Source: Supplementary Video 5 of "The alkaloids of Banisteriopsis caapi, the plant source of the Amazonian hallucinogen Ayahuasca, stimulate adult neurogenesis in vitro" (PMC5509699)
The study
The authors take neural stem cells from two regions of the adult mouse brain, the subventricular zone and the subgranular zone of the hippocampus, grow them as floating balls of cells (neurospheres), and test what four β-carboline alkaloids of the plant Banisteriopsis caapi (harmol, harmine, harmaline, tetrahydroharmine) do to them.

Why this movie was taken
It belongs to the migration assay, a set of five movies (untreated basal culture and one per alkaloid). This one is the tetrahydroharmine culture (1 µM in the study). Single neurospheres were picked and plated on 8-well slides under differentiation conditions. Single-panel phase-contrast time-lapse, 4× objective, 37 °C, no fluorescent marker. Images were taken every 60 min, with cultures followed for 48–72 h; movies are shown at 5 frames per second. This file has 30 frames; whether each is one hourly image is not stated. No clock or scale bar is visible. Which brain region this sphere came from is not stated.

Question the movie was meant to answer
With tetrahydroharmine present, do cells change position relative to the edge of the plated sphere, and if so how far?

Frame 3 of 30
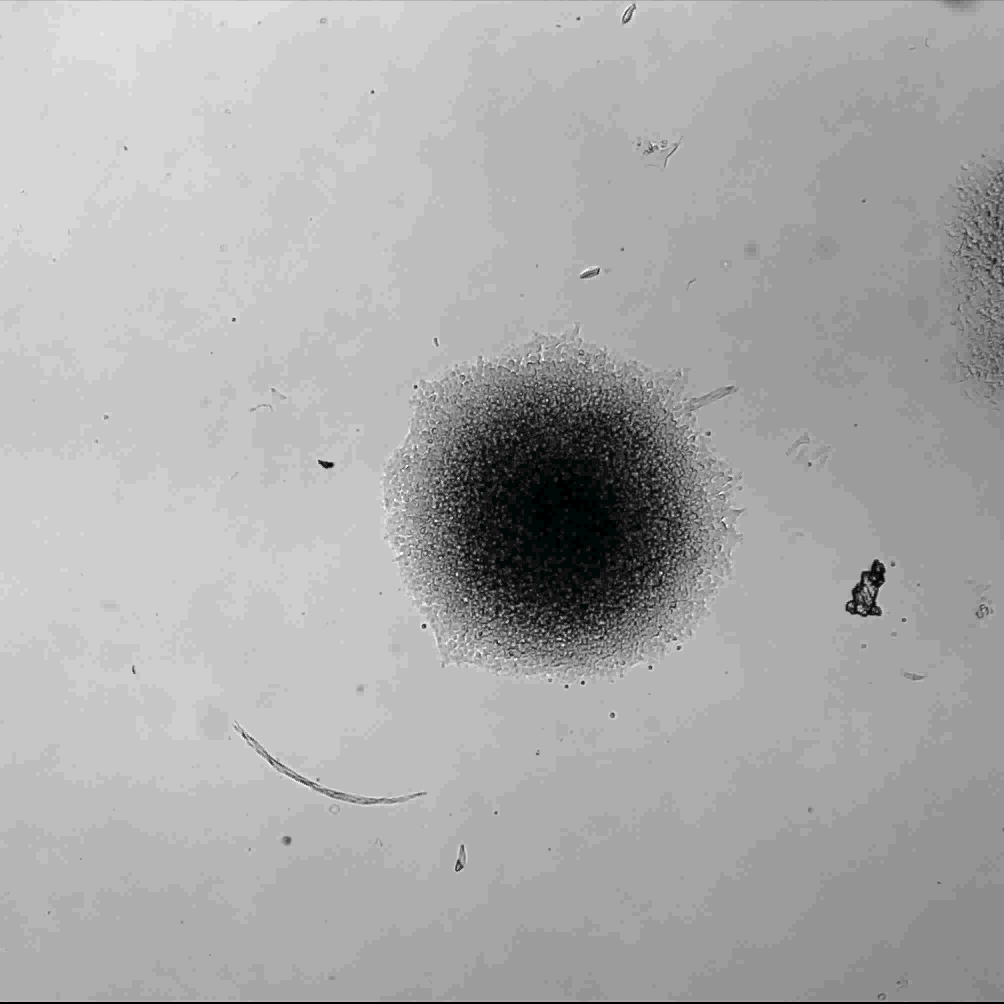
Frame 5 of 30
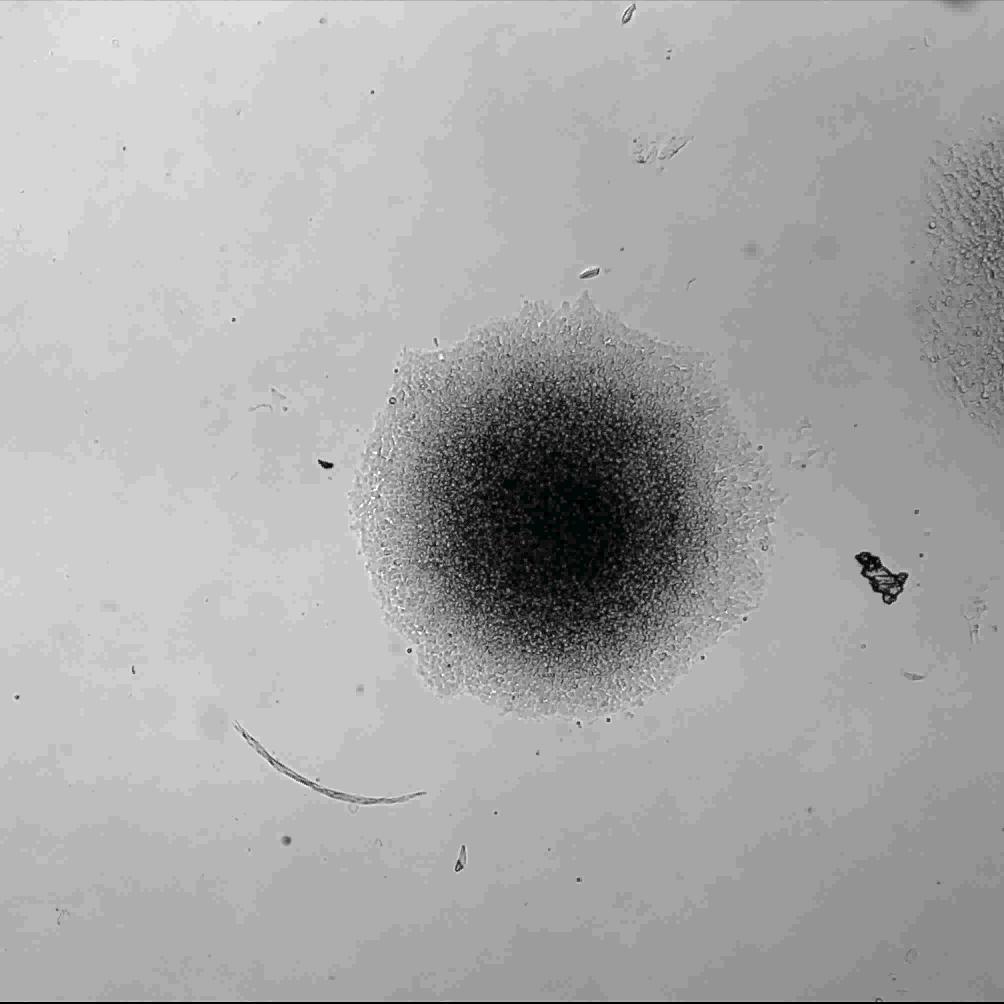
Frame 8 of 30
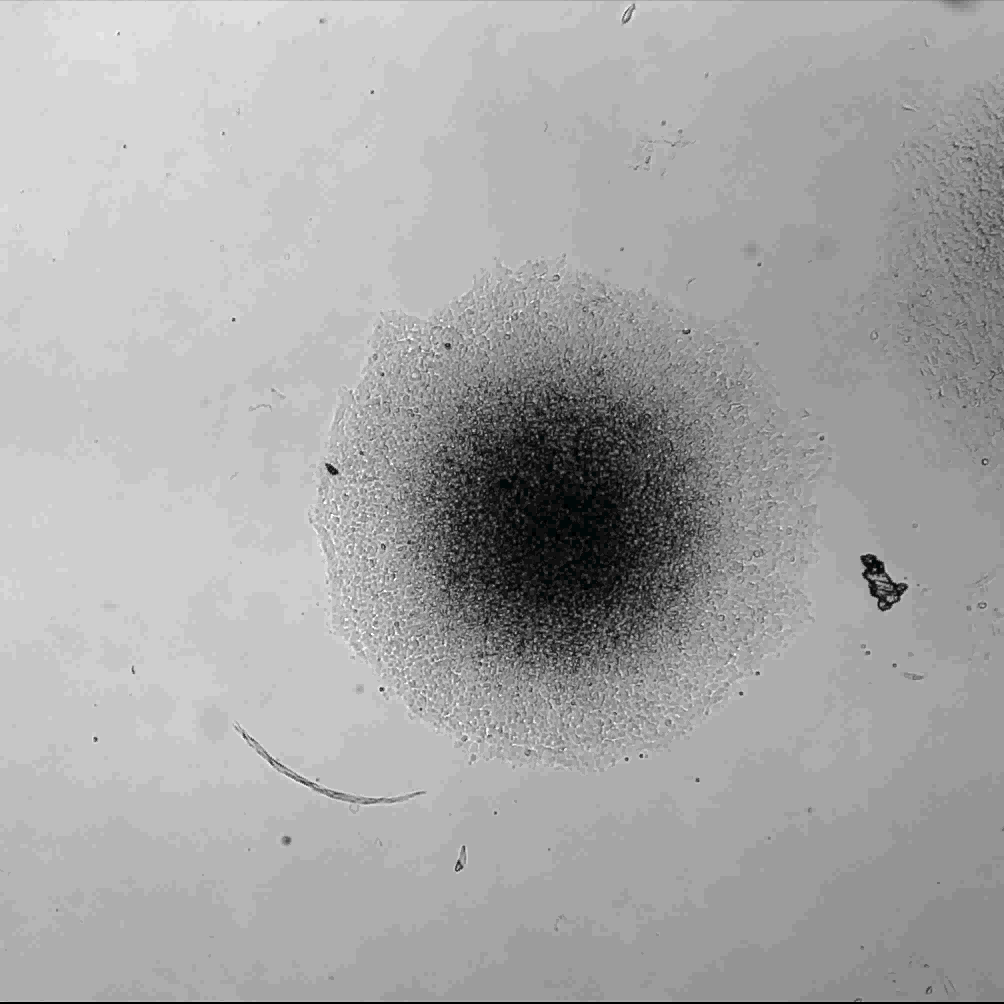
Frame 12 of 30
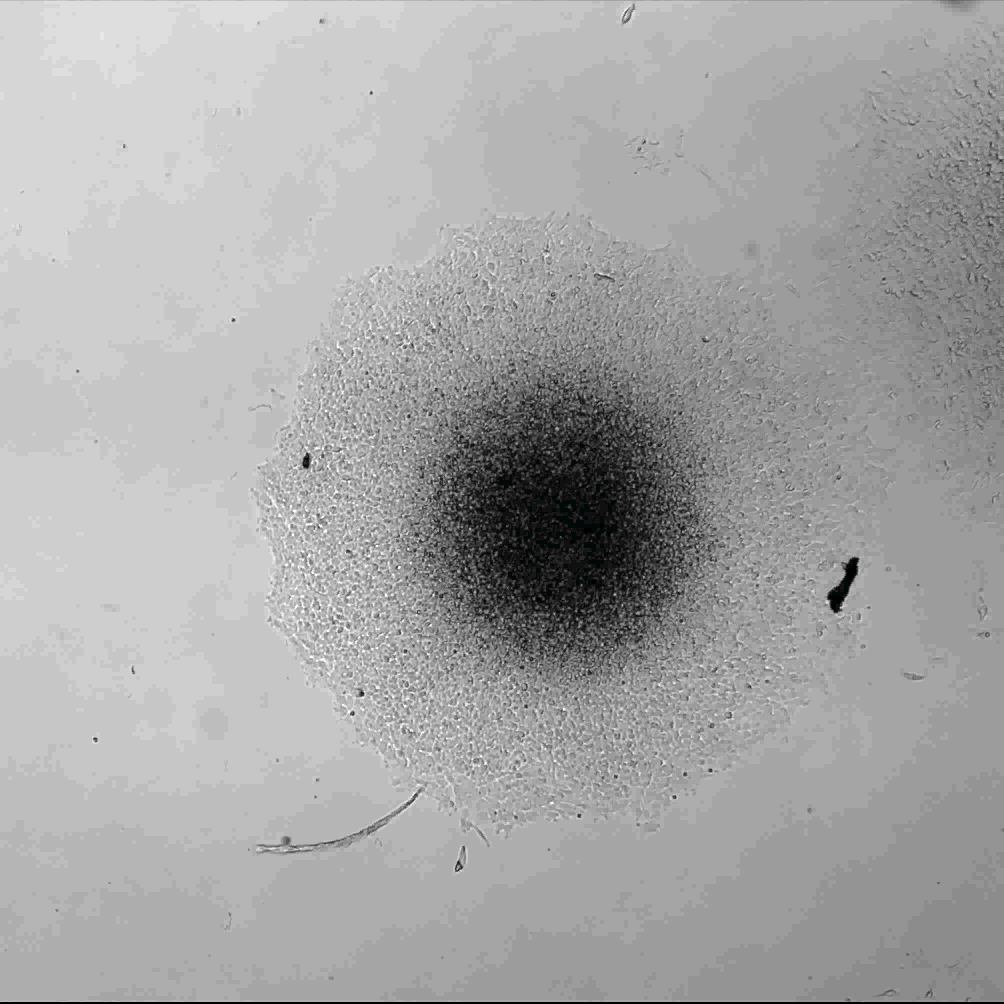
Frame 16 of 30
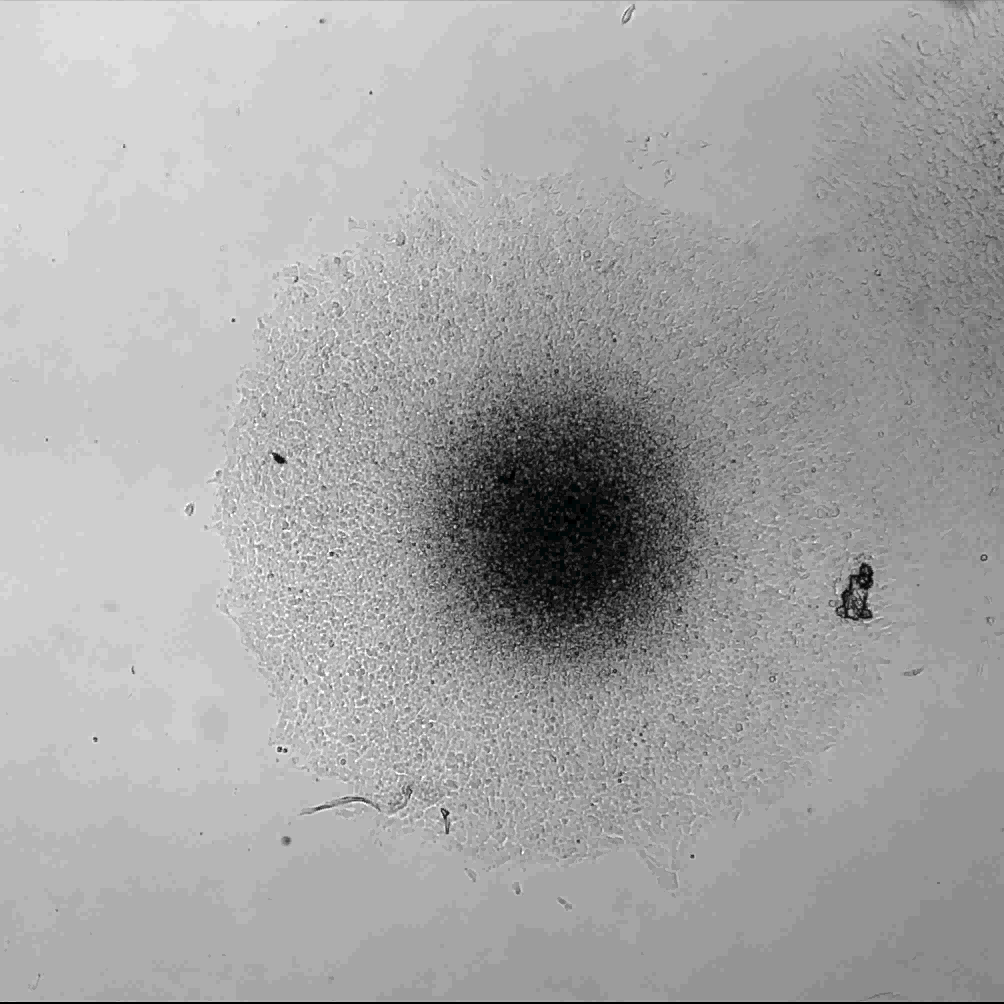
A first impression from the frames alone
Debris reverses direction: drawn inward at the front, then some carried outward inside the sheet. Seen: objects contacted at different times tend to turn and shift toward the sphere as the margin reaches them. These are the small particle at about frames 7-8, the rod at 7-9 (it appears to re-emerge just inside the sheet, not lost as my frame 8 note suggested), the large particle at 11-12, and the tailed speck at 13-16. The small and large particles then ride outward, and the rod may do so slightly. Established: crawling cells pull rearward on bound objects through actin flow and integrins. Inference: the edge is a zone of inward traction with net outward transport behind it, so the debris acts as an accidental force probe. The staggered timing weakens a single medium disturbance, although the fibre and large particle did move in the same step.

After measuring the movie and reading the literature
Spreading cells tug debris inward, then carry some
When the edge of a spreading sheet of neural stem cells reached four loose specks on the dish, all four shifted back toward the sphere and two were then clearly carried outward past where they began; similar inward tugs appear in the paper's other movies, so this looks like ordinary crawling-cell behaviour rather than a drug effect.

The tests that would decide the cause could not be run: no force measurement, no inhibitor, no cell-free well, no faster imaging. The one pooled test of direction did not succeed. Of 21 objects in five movies, 19 first stepped inward, but the same matching applied to empty points said 'inward' 74% of the time when it found anything; against that background the result is only suggestive (about 0.06 by hand). The list was hand-picked, and at least three matches disagree with the pictures.

What holds is what can be followed by shape in the tetrahydroharmine movie. The image does not drift. Four of four tracked objects shift toward the sphere as the sheet margin reaches them, at frames 7, 7, 12 and 14. The small particle moves in by 7 px and then out by 119 px. The large particle tips on edge, turns about 44 degrees, settles about 22 px nearer the sphere and then goes out 76 px; its outline matches by rotation and not by mirror image, so it did not flip. The rod goes in by 18 px, lost for one frame, and only regains its starting radius. The tailed speck goes in by 36 px and returns partly. So the reversal is clear in two of four, marginal in one and partial in one. The fibre is caught by its near tip, swung, buckled and gathered in.

Each of the other four movies shows at least one inward step at contact, with one such object in the untreated culture. Harmine's tailed speck repeats the whole course. Nothing therefore points to tetrahydroharmine.

The simplest account is that leading cells take hold of loose objects and pull them rearward, and that the objects then travel with cells moving outward. Rearward movement of objects bound near a cell edge is long established, and spreading aggregates collect particles at their rim. The first reader's 'zone of inward traction' is not shown. Tipping contributes. Loose objects also moved before contact, inward and outward, and one harmol object moved sideways and outward first. I could not show that debris rides at the speed of its neighbours.

In the passages read, the source paper scores only farthest migration distance. Figures 2 and 3 do not show this experiment; Supplementary Figure 1 was not available. The observation is real and expected: a new setting for known behaviour.

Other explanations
1. Medium disturbance or jolt. FOR: pre-contact moves in both directions; fibre and large particle move in the same step. AGAINST: no drift, small marks nearby stay put, staggered first moves; at f11 the fibre tip was at the margin and the large particle about 10 px from it. About 8% as the main cause.
2. Tipping or geometry only: cells go under or over an object and it topples. FOR: rod and large particle go edge-on; hourly-type sampling cannot separate toppling from pulling. AGAINST: large particle settles on the same face, displaced 22 px; small particle and some harmine rods shift without clear tipping. Contributes; about 13% as the whole cause.
3. Identity or tracking error. FOR: decoy bias, three mismatches, rod lost at f8. AGAINST: distinctive shapes in small, large and tailed objects. About 4% for the main-movie claim, larger for the pooled count.
4. Drug-specific effect. AGAINST: seen with all four alkaloids and in one basal object. Basal spreads slowly and has few objects, so rates cannot be compared; an effect of drug on strength is untested.

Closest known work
Nearest: PMC5691206 (opened, first 12,000 characters). S180 cell aggregates spread on microparticle-coated glass; peripheral cells take up ~1 micron particles, clear the substrate and form a particle-filled rim. Same: a sheet spreading from an aggregate collects particles at its edge. Differs: sarcoma cells, tiny internalised particles; no inward step in the part read.
PMC5299216 (opened, passages): beads on a fibroblast lamellipodium move toward the nucleus with actin flow; says this is long known. Same: inward step. Differs: single cell, coated bead, no outward ride.
PMC11285874 (opened, passages): confined aggregates with outward surface motion and inward flow above. Differs: cells, not debris, and tied to confinement.
PMC2195451 (not opened, abstract opening only): phagokinetic tracks.
Left as new: only the setting (large uncoated debris, neurosphere sheet) and the two steps seen in the same object, clear in 2 of 4.

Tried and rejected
Tracker with wrong starts, repeated. Automated front position is unreliable (jumps to ~347 on the left), so contact was judged from crops. A check returned nothing, rerun lighter. Mirror-flip idea for the large particle rejected. Pooled sign test not relied on after the decoy control. Cell-flow comparison failed on low correlation. Specks in basal upper left look like floating cells and were not used. Not possible here: inhibitors, coated beads, traction measurement, cell-free well, faster imaging.

